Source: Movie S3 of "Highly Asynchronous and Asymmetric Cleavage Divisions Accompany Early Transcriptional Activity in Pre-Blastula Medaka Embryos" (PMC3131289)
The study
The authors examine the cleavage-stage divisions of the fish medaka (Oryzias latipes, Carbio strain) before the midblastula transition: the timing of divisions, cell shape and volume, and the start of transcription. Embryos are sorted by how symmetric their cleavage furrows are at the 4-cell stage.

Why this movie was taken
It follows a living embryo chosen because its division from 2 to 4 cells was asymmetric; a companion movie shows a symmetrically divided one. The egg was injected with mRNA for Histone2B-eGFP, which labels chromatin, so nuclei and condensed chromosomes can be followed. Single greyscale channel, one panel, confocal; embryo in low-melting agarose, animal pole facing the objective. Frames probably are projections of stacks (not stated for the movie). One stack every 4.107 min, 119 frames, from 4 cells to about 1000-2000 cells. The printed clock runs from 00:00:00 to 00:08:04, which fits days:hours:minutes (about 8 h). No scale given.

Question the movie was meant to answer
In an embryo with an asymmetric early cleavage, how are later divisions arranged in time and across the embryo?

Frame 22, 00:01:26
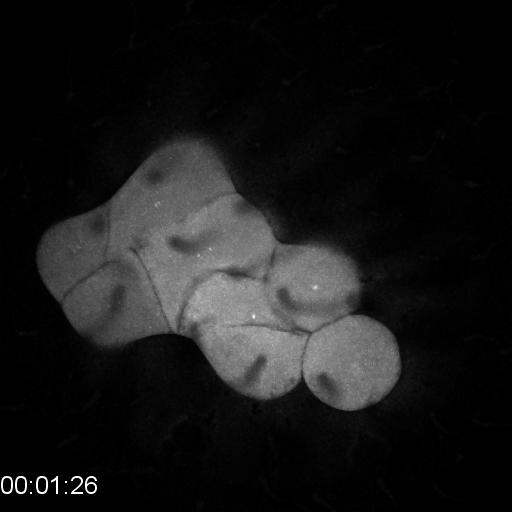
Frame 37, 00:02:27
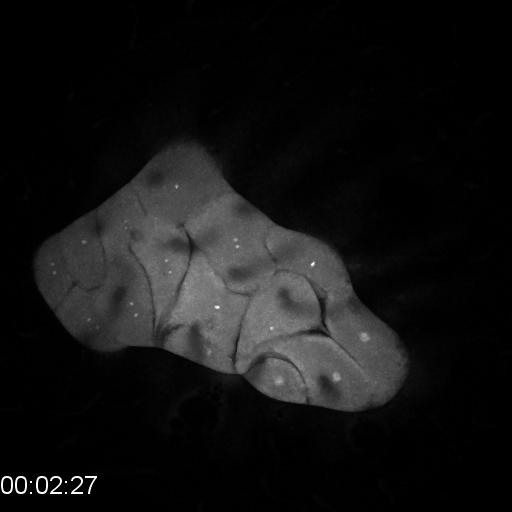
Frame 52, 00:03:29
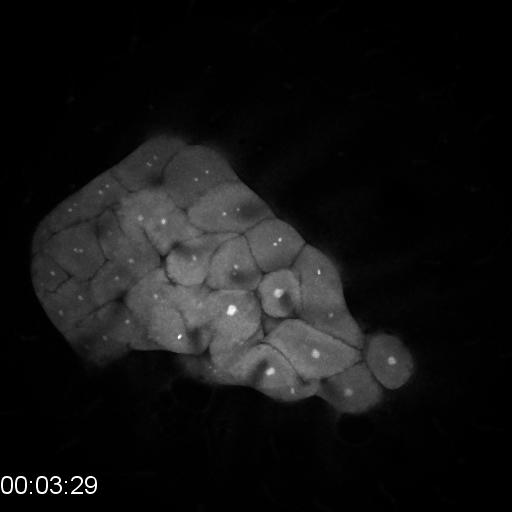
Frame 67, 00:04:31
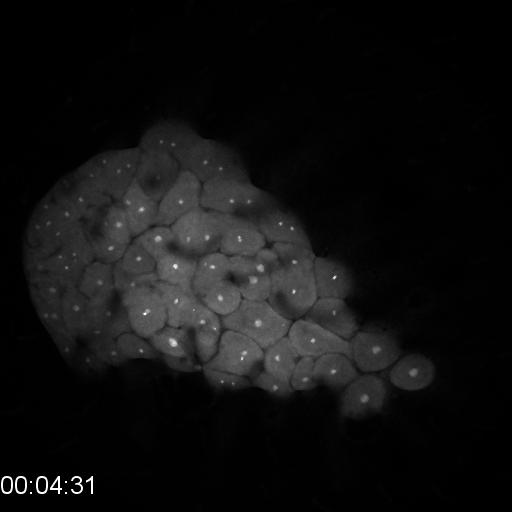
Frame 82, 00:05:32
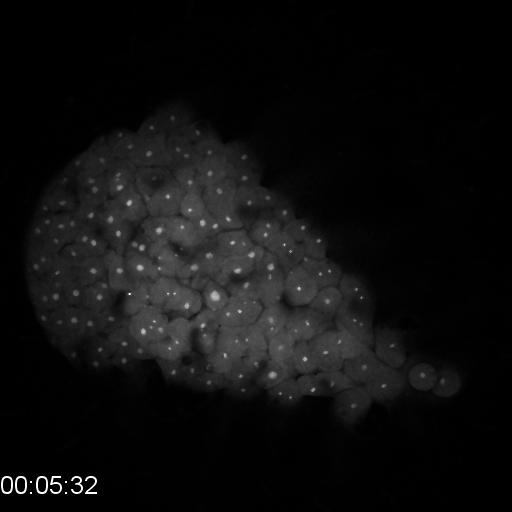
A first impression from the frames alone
Two sisters with long, unequal cycles (about 70 and 90 min) well before the embryo slows. Seen: both sisters keep interphase nuclei at 3:29–3:37 while neighbours of nearly the same age divide. One separates its chromatin at about 3:54. The other builds the largest, brightest nucleus in the embryo and divides at about 4:14. Known: pre-MBT fish cycles are short and fairly uniform, and the usual checkpoints are weak. Inference: a cell-autonomous delay at the 32–64-cell stage, from extra DNA, damaged or unreplicated DNA, or unequal inheritance of cell-cycle factors. The position-ordered wave cannot explain it, because cells closer to and further from the leading half divide on schedule around it.

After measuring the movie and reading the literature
A few embryo cells lag far behind sisters
In one asymmetric medaka embryo, a few early cells stayed between divisions about 1.5 to 2 times as long as usual while the sister cell divided sooner, a difference not seen between sisters in the one symmetric embryo available for comparison.

First, the limits. Why these cells wait cannot be tested in this movie: there are no stacks, no DNA measurement and no marker of replication or damage. There is one asymmetric embryo and one control.

Early fish embryos divide fast and nearly in step. The first reader saw two sister cells of a medaka embryo, born at the 32-64-cell stage, taking about 70 and 90 minutes. The pixels confirm the times. The mother separates her chromatin at frame 41; sister B divides at frame 58 and sister A only at frame 63-64, with one growing nucleus throughout. But cells further along the wave take 14-15 frames, so B at 17 is only mildly late. A is the outlier.

It is not alone. Edge cell C takes 21 frames, its sister D only 12. In the next round K1 takes about 28 and its sister K2 11-12. To ask how unusual this is, I timed sisters from birth to condensation. In this embryo 16 of 19 pairs agree within one frame and three do not: A/B, C/D, K1/K2. Two of those were added by hand because they were late, so 3 of 19 is not a frequency. In the symmetric embryo, 13 of 13 pairs agree in the matching round and 26 of 30 in the next; the other four, viewed one by one, were swapped tracks, one involving a mildly late cell.

A's giant nucleus need not hold extra DNA. The paper's Fig S3 shows nuclei growing until they condense, and A's signal begins and rises like its neighbours', then simply continues. Its condensed chromatin is of ordinary brightness, but that measure is too broad to exclude a doubling.

A's slow cycle seems to pass to one daughter, A1 (about 27 frames), and not to A2 (14). This is one case, with A1 dim at the end. K1 came from a mother with a normal cycle. I do not claim inheritance.

The source paper describes a wave across this embryo and shows the late nuclei as late right-side cells; its symmetric embryo also shows some early divisions at random positions. A wave cannot part sisters by nine frames. The nearest other paper reports large polyploid-like nuclei from cell fusion in later medaka embryos. What is left as new is a prolonged interphase in one of two sisters.

Several facts point to ordinary causes: all three slow cells lie in the bright half, K1 is the smaller sister, and cycles here are slower than the published 30 minutes. A cell-by-cell delay is seen; a checkpoint or unequal inheritance is only a guess.

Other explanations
1. Position-ordered wave (paper's account): cells on both sides and further from the leading pole divide on time, and sisters C and D differ by 9 frames. Under 5% as the whole explanation.
2. Tracking error or mitosis hidden in depth: real risk, since my automatic pairs gave at least four swaps and a second nucleus, from neighbour F2, lies in the mother's outline at f29-39. F2's chromatin leaves view after f40; young nuclei below A at f54-56 fit its hidden descendants. A, C and K1 were followed by eye frame by frame. About 8%.
3. Polyploidy, fusion or failed cytokinesis: reported in later medaka embryos (PMC10834446). Normal starting signal and ordinary plate brightness argue against it, weakly. About 15%.
4. Cell size: no volumes. B is small, which may explain its mild delay; K1 is also the visibly smaller sister, which counts for this rival; A looks as large as on-time neighbours. About 15%.
5. H2B-eGFP dose or light stress: A, C and K1 all lie in the bright half, which counts for it; equally bright neighbours (198,258; 194,306; 177,341) divided on time. Possible contributor.

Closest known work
Nearest: PMC10834446 (opened at passages): medaka live imaging; cycles about 30 min to the 9th division, no functional spindle checkpoint, abnormal divisions rare to the 64-128-cell stage, larger polyploid-like nuclei in late blastulae ascribed to cell fusion. Left as new: at 32-128 cells a large nucleus can arise by prolonged interphase, with the sister dividing sooner. PMC3131289 (source, read): same embryo, asynchrony by position or at random. PMC11315934 (passages): medaka cycles lengthen gradually from the 64-cell stage, so this stage is not fully before slowing; Chk1 overexpression slows cleavage; averages only. PMC4177712 (passages): killifish lose synchrony after division 5. PMC13680386 (passages): zebrafish synchrony high to cycle 10, fixed cells. PMC10978805 (passages, review): N/C ratio differences as a source of cell-to-cell cycle differences.

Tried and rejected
Fused or binucleate origin of A: judged less likely, not excluded. First plate measurement was spoiled by neighbours and droplet shadows (negative values); A's daughters there were unequal (11 against 4 at f64), which depth can explain, so no missegregation claim. Automatic S2 runs of 17-30 frames and S2 pairs differing by 10-14 frames: the regions viewed showed crowded nuclei and swaps; later runs (starting f70 on) were not checked. S3 runs of 16-23 frames starting f18-23 not verified, not counted. B's, C's second and K1's daughters could not be followed reliably. A check failed.

